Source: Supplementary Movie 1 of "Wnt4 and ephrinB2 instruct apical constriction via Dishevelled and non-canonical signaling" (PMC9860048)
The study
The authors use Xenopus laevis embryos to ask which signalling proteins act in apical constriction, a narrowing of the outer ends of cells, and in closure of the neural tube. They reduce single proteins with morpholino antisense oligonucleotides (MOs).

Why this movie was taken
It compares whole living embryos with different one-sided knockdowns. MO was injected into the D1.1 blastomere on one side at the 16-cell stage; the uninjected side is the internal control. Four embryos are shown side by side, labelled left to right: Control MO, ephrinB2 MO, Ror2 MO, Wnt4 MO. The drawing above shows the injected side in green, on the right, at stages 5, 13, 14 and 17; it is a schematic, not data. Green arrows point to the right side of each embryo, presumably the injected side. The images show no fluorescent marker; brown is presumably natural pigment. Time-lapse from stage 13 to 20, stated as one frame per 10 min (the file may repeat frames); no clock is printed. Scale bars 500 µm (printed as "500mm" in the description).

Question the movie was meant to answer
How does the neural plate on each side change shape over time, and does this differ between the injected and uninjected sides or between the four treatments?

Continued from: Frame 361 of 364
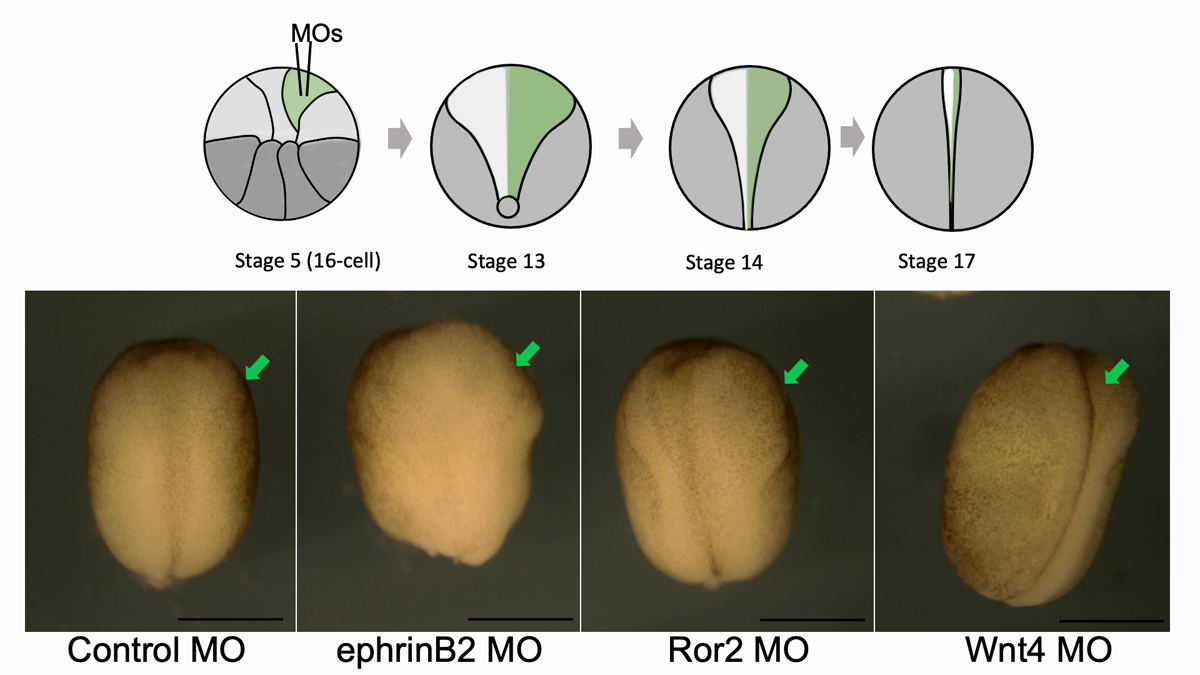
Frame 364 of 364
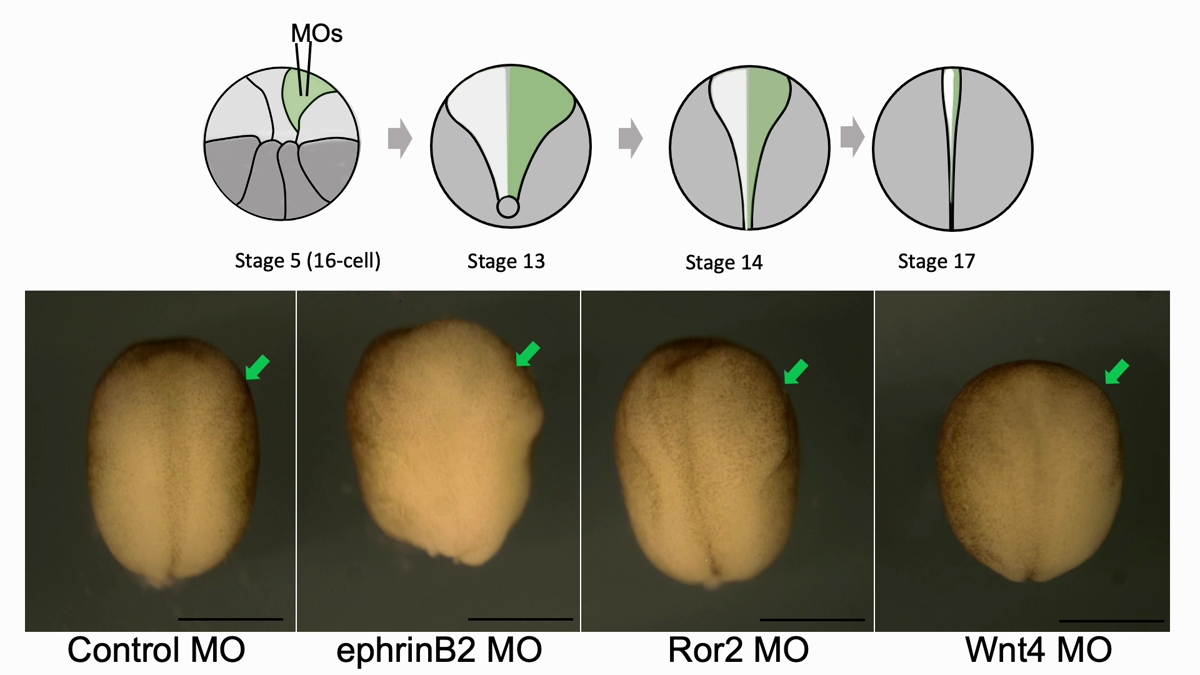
The Wnt4 embryo has not reopened its neural tube. Its abrupt return to a short, flat, open plate with a small blastopore notch means this recording has also restarted near stage 13, after 60 exposures of its own, while the other three replays continue.

The restart shows what its tissues achieved in one run. By the end, the embryo was roughly a quarter longer, so axial elongation went ahead despite the knockdown. The midline began almost central between two similar halves, so its later offset toward the injected side arose during the run. At the start, coarsely pigmented cells were concentrated on the uninjected flank, whereas later they reached the groove. By about seven hours they had moved some 150 to 260 µm toward the midline and the midline itself about 100 µm toward the injected side, while the injected flank had stayed nearly in place. This fits epidermis drawn in behind a medially moving fold, combined with a roll or sideways pull of the midline. Relative to that midline the two halves narrowed by similar amounts, the injected one lagging only a little, so its defect is likely but mild and its late width unreliable. Apical constriction itself was not resolved.

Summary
Convergent extension lengthens and narrows the neural plate, while apical constriction bends it so that its borders rise and meet. In other Xenopus work convergent extension comes first and acts posteriorly, and apical constriction follows throughout the plate (PMC9340557); neither was resolved cell by cell here. Each embryo's run holds 60 exposures, about ten hours at the stated interval. Control, ephrinB2 and Ror2 play at about 2.3 minutes per frame and Wnt4 at about 1.65, so in the same frame the Wnt4 embryo is younger.

All plates began flat and open (frame 1). By frame 128, almost five hours, the control had gathered an even anterior pigment band, while the Ror2 embryo had a streak and pigmented wedge on its uninjected half. By frame 221, about 8.5 hours, the control plate was a slim wedge and midline groove. The Ror2 injected half stayed broad with scattered pigment, and the ephrinB2 embryo had raised a fold edge only on its uninjected half. The Wnt4 groove lay off-centre and bowed further until about frame 361, increasingly through rotation of the embryo. Control, ephrinB2 and Ror2 recordings restarted by frame 260 and Wnt4 by frame 364, so later frames of the first three are replays.

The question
The movie answers this in large part. Following pigmented cells near the midline, both control halves narrowed together, to about 40 to 45% of their starting width by eight hours (frame 208). The Ror2 uninjected half narrowed to about 30 to 40% over the run while its injected half kept about 95% at the head and 75 to 80% in the trunk, a difference visible from about frame 74. The ephrinB2 halves differed most at the head, about 45% against 90% (frame 252), and the injected flank indented by about 65 µm behind the head. An embryo with ephrinB2 knocked out on both sides, filmed in the same study, indents on both flanks like this. The Wnt4 injected half lagged only slightly, though it lacked a fold edge near the midline (frames 221 to 273); roll distorts its later widths. One embryo per treatment, no lineage marker and no visible cell outlines mean apical constriction itself was not measured.

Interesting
The axis lengthened by roughly 20 to 25% in all four embryos (frame 1 against 256, or 361 for Wnt4). Elongation may not require normal folding of both halves, or uninjected tissue and mesoderm may drive it. I am confident of the lengthening, not the cause. Bilateral knockdown and cell tracking would test it.

The Ror2 pigmented wedge stopped sharply at the midline (frames 104 to 195), with scattered pigment beyond it. Constriction may fail within the depleted cells themselves, because a neighbouring normal half does not rescue them. Blocked apical constriction in other work also removes the pigmented hinge line on the injected side (PMC3839891). I am moderately sure; membrane-labelled apical areas, a lineage marker and Ror2 rescue would test it. The flank crease is not diagnostic, as the control forms one too.

The late midline lay toward the uninjected side in the Ror2 embryo but toward the injected side in the Wnt4 embryo (frames 221, 273). Unequal forces between halves could differ between knockdowns, but rolling is as likely. I have low confidence; replicate held embryos, optical cross-sections and laser cuts across each half would distinguish these.

